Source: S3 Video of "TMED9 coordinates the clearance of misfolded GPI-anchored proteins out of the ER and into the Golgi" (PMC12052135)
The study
The authors use cultured Normal Rat Kidney (NRK) cells to ask what TMED9, a p24-family membrane protein of the early secretory pathway, does in the quality control of misfolded GPI-anchored proteins. The model misfolded protein is YFP-PrP*, a prion protein with a C179A mutation that removes its only disulfide bond.

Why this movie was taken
It follows live NRK cells through successive drug steps, named in text on the frames: untreated; cycloheximide (CHX, blocks new protein synthesis) + BRD4780 (a small-molecule TMED9 inhibitor) for 30 min; washing with CHX-only medium for 30 min; then CHX + thapsigargin (TG, an ER stressor). Five stacked panels show the same field, top to bottom: YFP-PrP* (yellow); CER-TMED9, Cerulean-tagged TMED9 (cyan); mCh-Sec61 beta, an ER marker (red); merge of CER and mCh; merge of all three. Spinning disk confocal, one image every 5 min. The last frame is labelled TG 115 min; the printed time appears to restart at each step. Scale bar 10 µm.

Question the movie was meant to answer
Where are TMED9 and YFP-PrP* relative to the ER marker during each drug step, and does either distribution or brightness change?

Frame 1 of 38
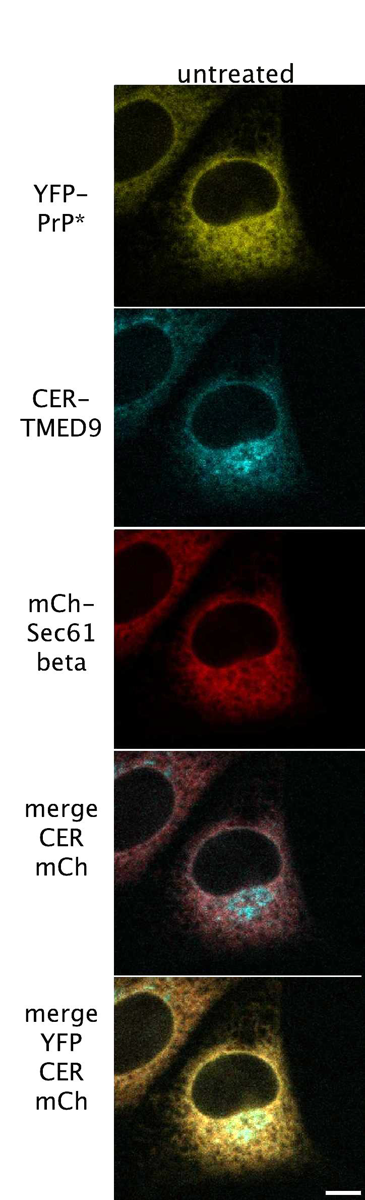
These NRK cells are holding a misfolded GPI-anchored protein in the ER while the machinery that could export it cycles nearby. YFP-PrP* lacks its only disulfide bond; in earlier work it was mainly retained in the ER at steady state, leaked slowly to the Golgi, and was released by ER stress through the Golgi and cell surface to lysosomes (PMC10499038, PMC6541436). p24 proteins such as TMED9 shuttle between the ER and Golgi in COPII and COPI vesicles, helping to select cargo, including GPI-anchored proteins.

In the untreated cell, YFP-PrP* follows mCh-Sec61 beta around the nuclear envelope and through the cytoplasmic network, so most of it is in the ER. CER-TMED9 shares that pattern faintly, indicating an ER pool, but concentrates in a patchy cluster against one side of the nucleus that Sec61 beta does not match. No marker here confirms it as Golgi, but in a companion movie from this study the TMED9 cluster coincides with a Golgi marker. PrP* shows no bright cluster of its own, yet over the TMED9 cluster it is about 1.5 times higher relative to Sec61 beta than in nearby ER, so a small share has probably reached the Golgi already.

The experiment will ask whether BRD4780 shifts TMED9 or PrP*, whether washout reverses that, and whether thapsigargin, which empties ER calcium by blocking SERCA, then mobilises PrP*. Cycloheximide leaves only existing protein to follow, but is not neutral: in these cells it tightened the hold of the chaperone calnexin on PrP* and slowed its export (PMC10499038).

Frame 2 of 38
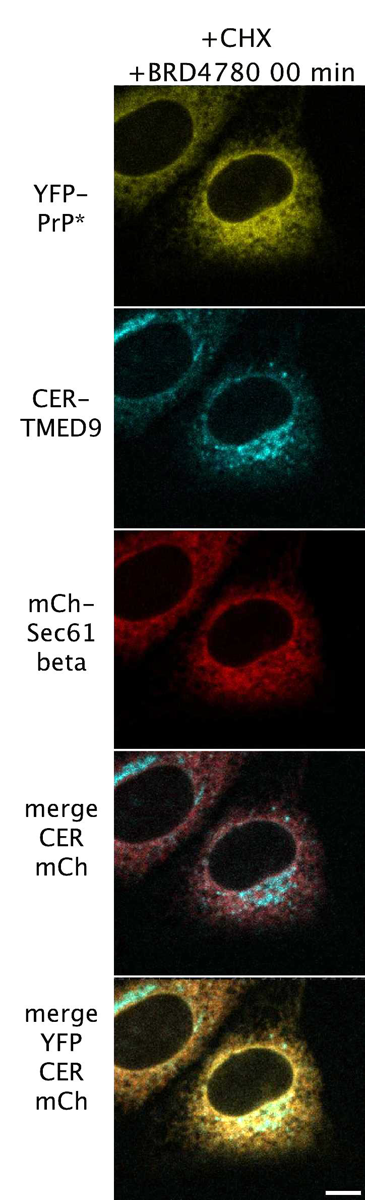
The secretory pathway keeps its untreated layout as BRD4780 and cycloheximide are added: PrP* still overlaps Sec61 beta at the nuclear envelope and in the peripheral network, so the misfolded protein remains mostly in the ER. TMED9 still keeps a faint ER pool and a juxtanuclear concentration, now drawn out along one side of the nucleus, with a few separate puncta across the cytoplasm. The neighbouring cell shows a dense TMED9 ribbon beside its nucleus, which strengthens the guess that these are Golgi-associated membranes, with the puncta perhaps ER-Golgi intermediates.

The sharper TMED9 structures could be an early drug effect, but at 0 min that is hard to claim. Cells and nuclei have shifted and changed outline, and more of the neighbour is in view, so a slightly different optical section through a ribbon that constantly remodels would explain them too. This frame is best taken as the starting point for the 30 min of inhibitor.

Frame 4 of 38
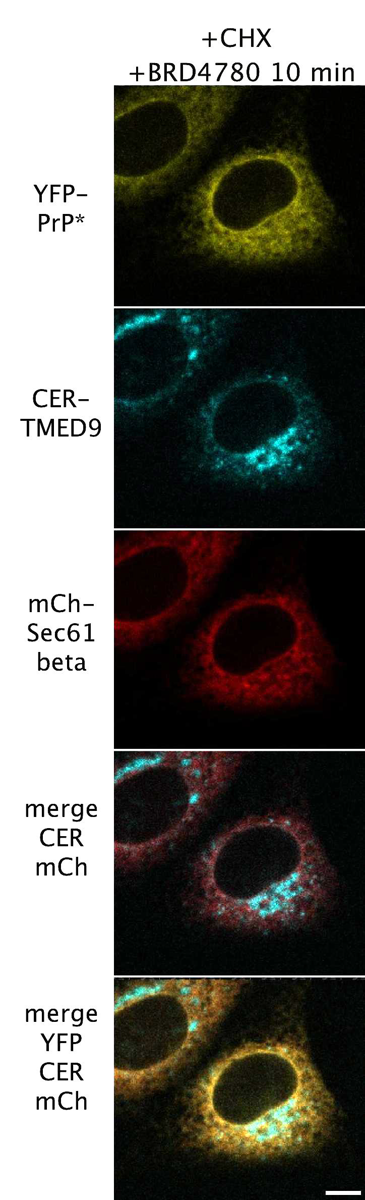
TMED9 appears to be shifting from the ER towards its juxtanuclear compartment during the first 10 min of BRD4780 plus cycloheximide. In the central cell the cluster beside the nucleus brightens and clumps more sharply, rising from about a fifth to a third of the TMED9 in the section, while the nuclear-envelope and reticular signal fades by about a tenth relative to Sec61 beta. The neighbour changes the same way, with compact TMED9 patches standing out near its nucleus. Sec61 beta keeps its shape and nearly all its brightness, so the ER itself is not visibly collapsing or slipping out of focus, which makes a focus change alone less likely.

With synthesis blocked, the brighter cluster probably reflects redistribution of existing TMED9: continued ER exit with less COPI-mediated return would do this. BRD4780 might alter that cycling, but cycloheximide alone could also let recently made TMED9 drain out of the ER. The CHX-only washout should help separate these.

PrP* does the reverse on a small scale. Its excess over the TMED9 cluster falls from about 1.5 to 1.2 times nearby ER even as TMED9 brightens there, so its small juxtanuclear pool is probably moving on without being refilled. In these cells cycloheximide alone emptied the Golgi of PrP* within 30 min (PMC10499038), so BRD4780 need not be the cause. The ER pool shows no clear loss.

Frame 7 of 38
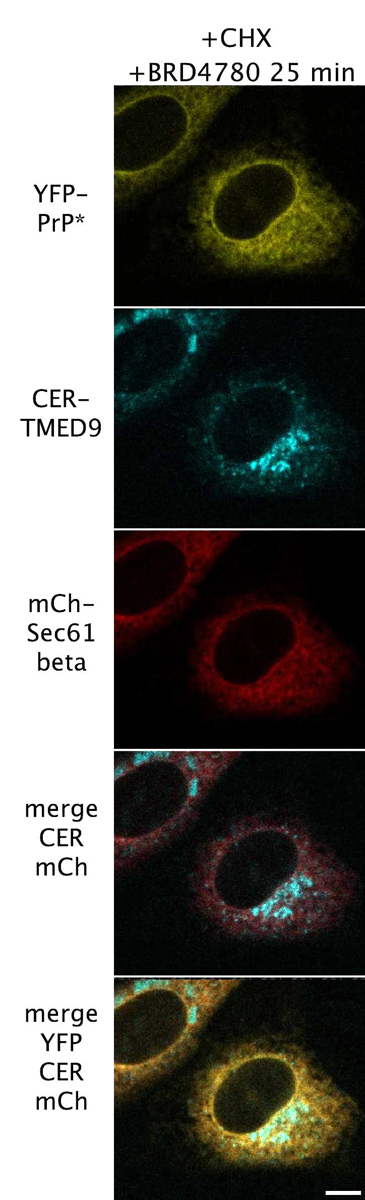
TMED9 stays concentrated beside the nucleus and its redistribution has slowed, suggesting that most of the early shift happened in the first 10 min. In the central cell the juxtanuclear meshwork holds its form until 20 min, then resolves into fewer, thicker clumps at 25 min. In the neighbour, a compact TMED9 patch lengthens along the nuclear envelope. Golgi-type membranes remodel this way as elements fuse and slide, so this need not be a drug effect. A weak nuclear-envelope signal persists, so TMED9 has not fully left the ER. Sec61 beta is slightly dimmer and softer at 25 min, so some of the last dimming could be focus or bleaching.

PrP* remains on the nuclear envelope and ER network, with no new puncta, and little excess is left over the TMED9 clumps. In other work, BRD4780 sent a misfolded mucin from TMED9-containing compartments to lysosomes (PMC9888432). Here, 25 min of inhibitor has not visibly released ER PrP*, but the test is weak: cycloheximide by itself strengthens calnexin's hold on PrP* and suppresses its export (PMC10499038), so the ER pool would be expected to stay put with or without BRD4780.

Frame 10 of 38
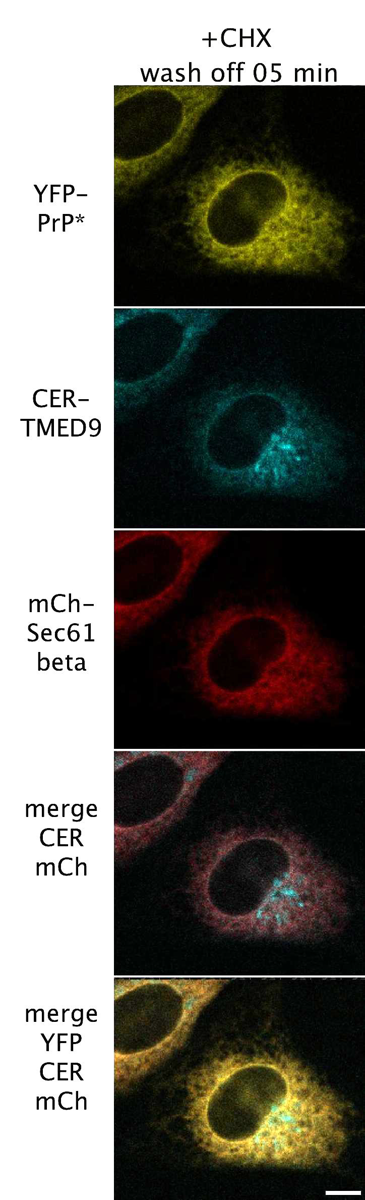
TMED9 is returning to the ER as BRD4780 is washed out. Its distribution holds through 30 min of inhibitor, begins to reverse at wash 0 min, and has clearly reversed by 5 min: the juxtanuclear share in the central cell falls from about a third to a quarter and then to an eighth. The clumps thin and dim and the scattered puncta fade. The neighbour also loses most of its bright patches.

All three proteins look about a fifth to a third brighter from wash 0 min, so that step comes from imaging or focus at the medium change and cannot itself be read as TMED9 gain. Relative to Sec61 beta, however, ER TMED9 rises by about a sixth by 5 min, while its clumps dim, so the transfer is real. Because cycloheximide is still present, the regained ER signal should be existing TMED9, probably retrieved by retrograde, COPI-type transport. This weakens my earlier suggestion that cycloheximide alone drained TMED9 from the ER, and points to a reversible effect of BRD4780 on its cycling.

PrP* stays in the ER network without evident loss, so TMED9 has moved both ways without visibly mobilising the ER pool of PrP*.

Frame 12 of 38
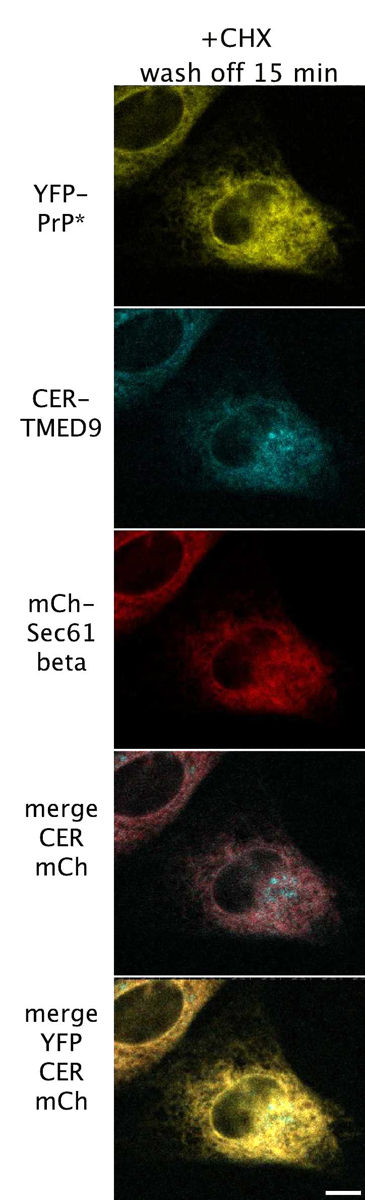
TMED9 continues to leave its juxtanuclear compartment and blend into the ER as washout proceeds. In the central cell the streaky cluster breaks down to a few small spots by 10 min, and at 15 min only faint puncta remain over a diffuse TMED9 signal that follows Sec61 beta. The neighbour keeps weak patches near a nuclear envelope that still carries TMED9. Most of the reversal therefore takes about 15 min. Probably, retrieval from Golgi-type membranes has resumed and outpaces ER exit.

The central nucleus now appears partly overlain by ER, in PrP* and Sec61 beta alike, so the cell or its nucleus has shifted relative to the optical section. Some clumps may simply lie out of plane, and the last step of the loss is less certain than the trend.

PrP* looks denser beside the nucleus, but Sec61 beta thickens in the same place, so this fits more ER in the section rather than Golgi entry. PrP* is still mostly in the ER, without evident loss.

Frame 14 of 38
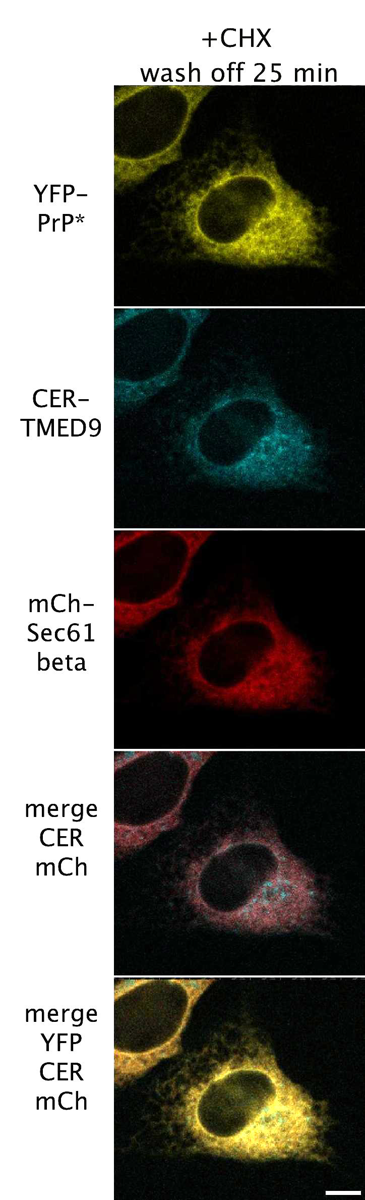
TMED9 has settled into a mainly ER distribution late in the washout, with only a small juxtanuclear remnant. In the central cell its spots persist beside the nucleus at 20 min, and at 25 min they are weaker and finer, within a TMED9 signal that outlines the whole nuclear envelope and follows Sec61 beta through the reticulum. The whole nuclear outline is back in view, yet the large clumps seen under BRD4780 have not reappeared. This weakens my concern that they had only slipped out of plane, though the section need not be the original one. Little net change since 15 min suggests that ER exit and retrieval are probably near a new balance, with more TMED9 in the ER than during inhibition.

PrP* remains on the nuclear envelope and ER network after nearly an hour of cycloheximide, without evident loss. Its sharper nuclear rim is matched by Sec61 beta, so it reflects the section rather than PrP* movement. This persistence should not be read as the protein's normal lifetime, because cycloheximide itself stabilises PrP* on calnexin and roughly doubles its half-life, from about 1.5 to 3 h (PMC10499038). It does give a stable baseline for thapsigargin, and shows that repeated imaging bleaches the YFP little.

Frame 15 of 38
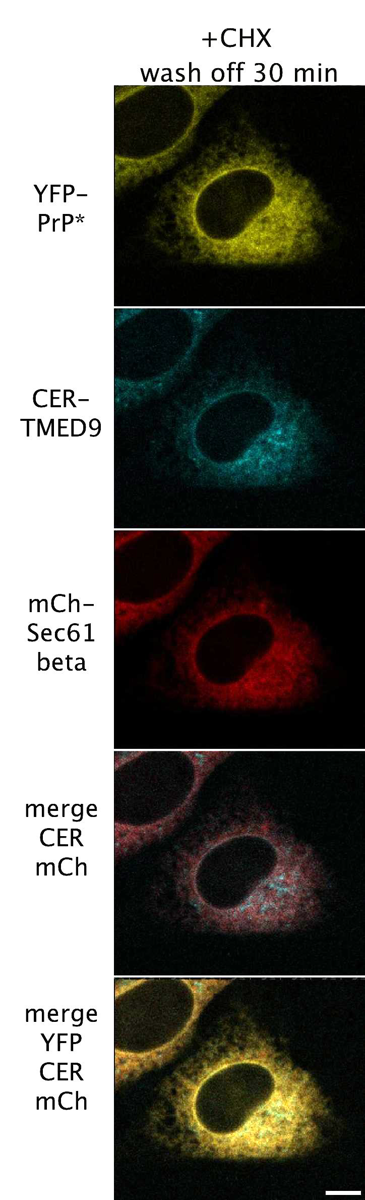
TMED9 ends the washout close to where it was five minutes earlier, shared between the ER and a small juxtanuclear compartment. In the central cell it still traces the nuclear envelope and reticulum with Sec61 beta, while the remnant beside the nucleus now shows as a few short streaks rather than fine spots. The neighbour keeps only a small patch. This supports the idea that TMED9's ER exit and retrieval are near balance once BRD4780 is gone. The streaks may be Golgi-type elements regrouping, but the nucleus is cut more cleanly here, so a small change of section could also bring them into view.

PrP* remains on the nuclear envelope and ER network, with no separate cluster matching the TMED9 streaks and no evident loss. TMED9's inhibitor-induced shift has more than reversed: its juxtanuclear share is about 7%, against roughly 22% before treatment. Thapsigargin will therefore act on a cell that still holds its misfolded cargo in the ER, but whose Golgi-side TMED9 is depleted.

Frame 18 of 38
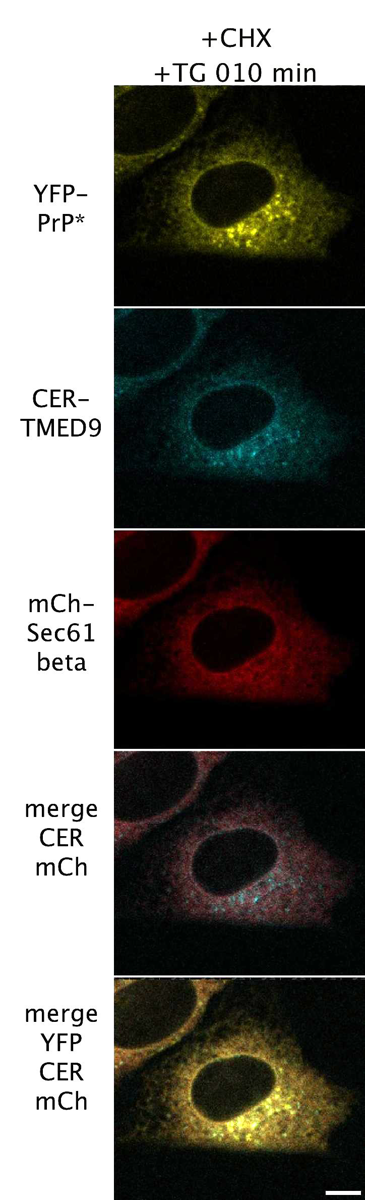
PrP* is now leaving the ER under thapsigargin. At 0 min it still follows Sec61 beta. By 5 min faint spots appear beside the central nucleus, and by 10 min they are bright puncta while PrP* on the nuclear envelope and in the reticulum falls by more than a quarter relative to Sec61 beta. The neighbour shows a few small new PrP* spots and a similar ER loss. Sec61 beta forms no matching puncta and keeps its rim and network, so ER clumping or a change of section would not explain this.

With synthesis blocked, the puncta must be existing ER protein being moved. Thapsigargin lowers ER calcium, which probably loosens chaperone retention, notably by calnexin, and lets PrP* engage p24 export receptors and COPII sites.

TMED9 changes less: its streaks become scattered spots in the same juxtanuclear region while its ER signal and juxtanuclear share stay level. The new PrP* puncta form on these TMED9-rich spots rather than beside them, since TMED9 is raised at the puncta well above their immediate surroundings. They are therefore probably ER-Golgi intermediates or Golgi that TMED9 already occupies. PrP* export after washout suggests that any BRD4780 effect on this route is not lasting.

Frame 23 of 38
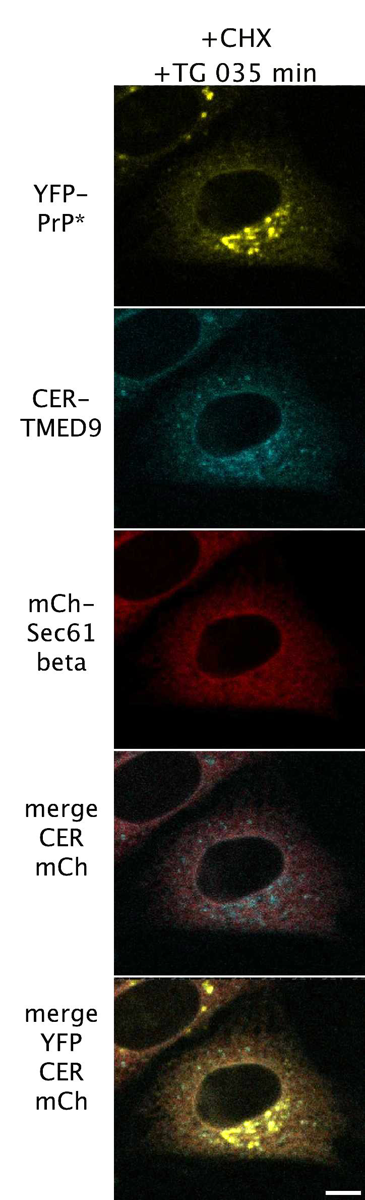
Thapsigargin keeps draining PrP* from the ER into a juxtanuclear compartment, now most likely the Golgi. In the central cell the fine puncta become larger, brighter clumps that peak at 20 to 30 min, while the reticulum and nuclear rim lose PrP* steadily: relative to Sec61 beta, half is gone by about 25 min and 60% by 35 min. The neighbour drains at least as fast, losing half by 20 min and two-thirds by 35 min. It shows fewer clumps, probably because much of its Golgi lies outside the field. Sec61 beta keeps its shape and total signal, so the ER membrane persists while this cargo leaves it.

TMED9 is present where PrP* gathers. It is locally raised in the PrP* clumps, far more than Sec61 beta, but does not accumulate further as cargo arrives. It also stays on the nuclear envelope and reticulum and in scattered spots, some on the far side of the nucleus with little PrP*, which are probably ER exit sites or ER-Golgi intermediates. In a companion movie without washout, PrP* clumps likewise coincided with TMED9 and a Golgi marker, so TMED9 and its cargo can share Golgi membranes while TMED9 keeps cycling.

No PrP* outlines the cell surface yet. Total PrP* in the central section is nevertheless down by about 40% at 35 min, more than the clumps make up for, perhaps through cargo lying out of plane, quenching in acidic compartments or onward traffic.

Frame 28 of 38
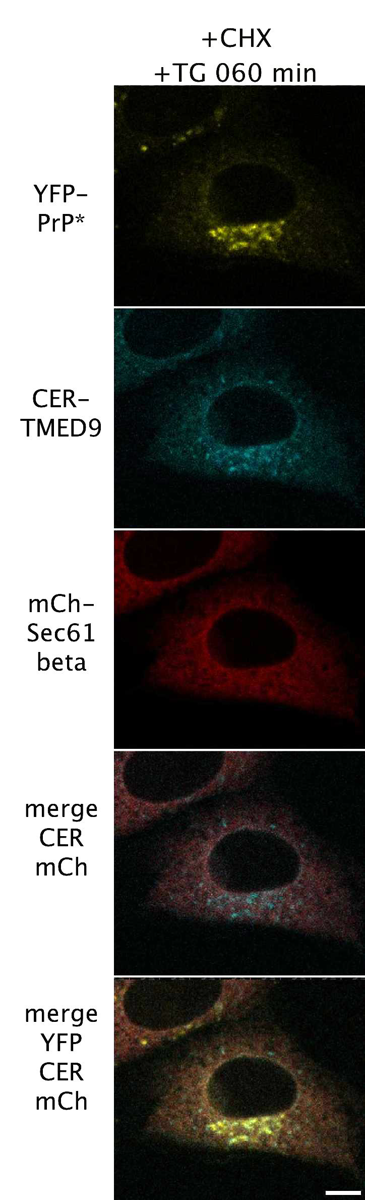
PrP* has passed its peak in the juxtanuclear compartment, which is now losing cargo faster than the ER supplies it. In the central cell the clump signal falls steadily rather than holding: it is about a fifth below its 25-min peak at 45 min and two-fifths below at 60 min, when the clumps have thinned into a dimmer, finer meshwork against the nucleus. The neighbour's large PrP* spots also shrink and fade while shifting along its nuclear envelope. The reticulum and nuclear rim keep draining, to about a quarter of their starting PrP*, so return to the ER does not explain the decline.

With synthesis blocked, the Golgi is probably sending PrP* onward, as earlier work found en route to the surface and lysosomes. No surface outline or clear new population of peripheral vesicles shows this, however. Bleaching should be a minor part, since PrP* barely dimmed within either earlier half-hour step at the same frame interval, and Sec61 beta and TMED9 totals hold nearly steady; YFP quenching in acidic compartments remains possible.

TMED9 keeps its ER pool, its scattered spots and its presence in the fading PrP* clumps, without following the PrP* decline. This fits a cycling receptor that outlasts one wave of cargo.

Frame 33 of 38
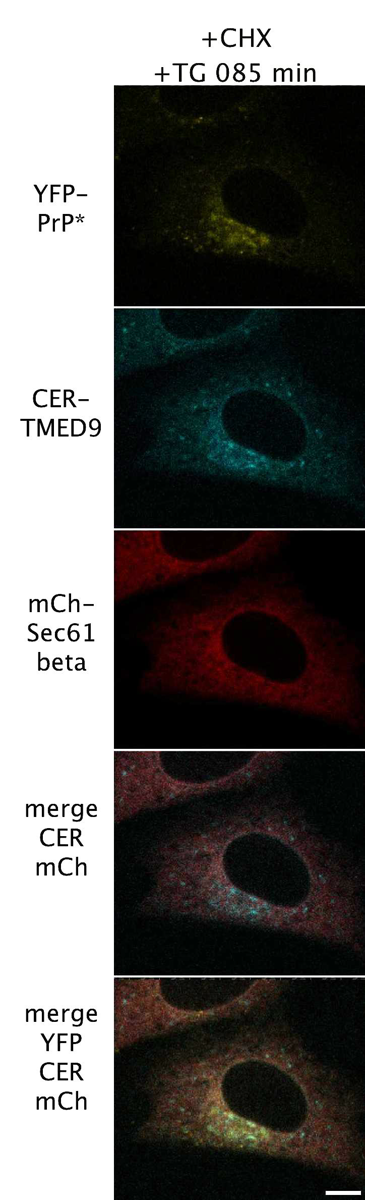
The juxtanuclear compartment goes on losing PrP*, and little is left in the ER to replace it. In the central cell the clumps still stand out at 65 min, then dim step by step into a weaker, more granular patch by 85 min, losing a further two-fifths of their signal. The neighbour's PrP* spots flicker in and out of the section until 75 min, then nearly vanish. Sec61 beta holds its pattern and nearly all its brightness, and YFP bleached little before thapsigargin, so loss of focus or bleaching is unlikely to be the main cause. Continued export from the Golgi, then lysosomal breakdown or YFP quenching in acidic lysosomes, probably explains most of it: in another cell line, thapsigargin plus cycloheximide destroyed about 80% of PrP* in 3 h, and blocking lysosomal acidification prevented this (PMC6541436). A few small PrP* dots around the patch could be carriers, but no surface outline or lysosome marker shows the route.

TMED9 does not fall with PrP*. Its juxtanuclear share rises only slightly, while its ER pool and scattered spots persist. As the nucleus turns, the remaining PrP* still coincides with local TMED9 maxima, probably on shared or closely apposed Golgi membranes. Because TMED9 there stays level as PrP* fades, the overlap is not PrP* signal leaking into the TMED9 image, but it does not show binding.

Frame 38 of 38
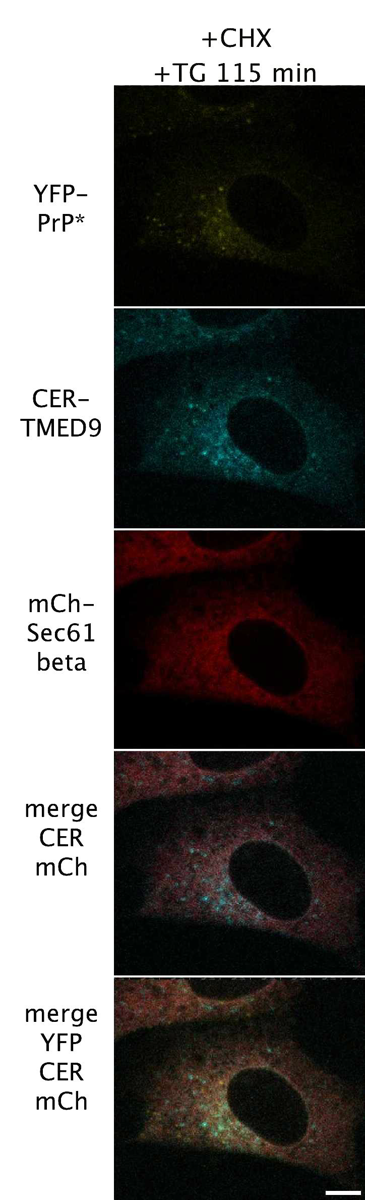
The last of the PrP* wave is dispersing from the juxtanuclear compartment. In the central cell the granular patch dims steadily from 85 min, losing more than half its remaining signal, and leaves by 115 min a weak remnant, about an eighth of the peak, and small separate dots in the cytoplasm beyond it. The neighbour keeps only a few faint spots. The dots are probably post-Golgi carriers, endosomes or lysosomes, but with no marker and no surface outline the destination stays unproven.

TMED9 does not fade with the cargo. Its puncta, its juxtanuclear share of about a tenth and its ER pool stay essentially unchanged alongside a stable Sec61 beta network. The PrP* remnant still sits on TMED9-rich spots, but most TMED9 puncta now carry little PrP*, as expected of a receptor pool that persists after its cargo has passed.

Overall, BRD4780 reversibly shifted TMED9 without visibly mobilising the ER pool of PrP*, under cycloheximide that itself restrains export, whereas thapsigargin largely emptied PrP* from the ER after washout. Because the two drugs were never combined here, this sequence cannot show whether that export needs TMED9.

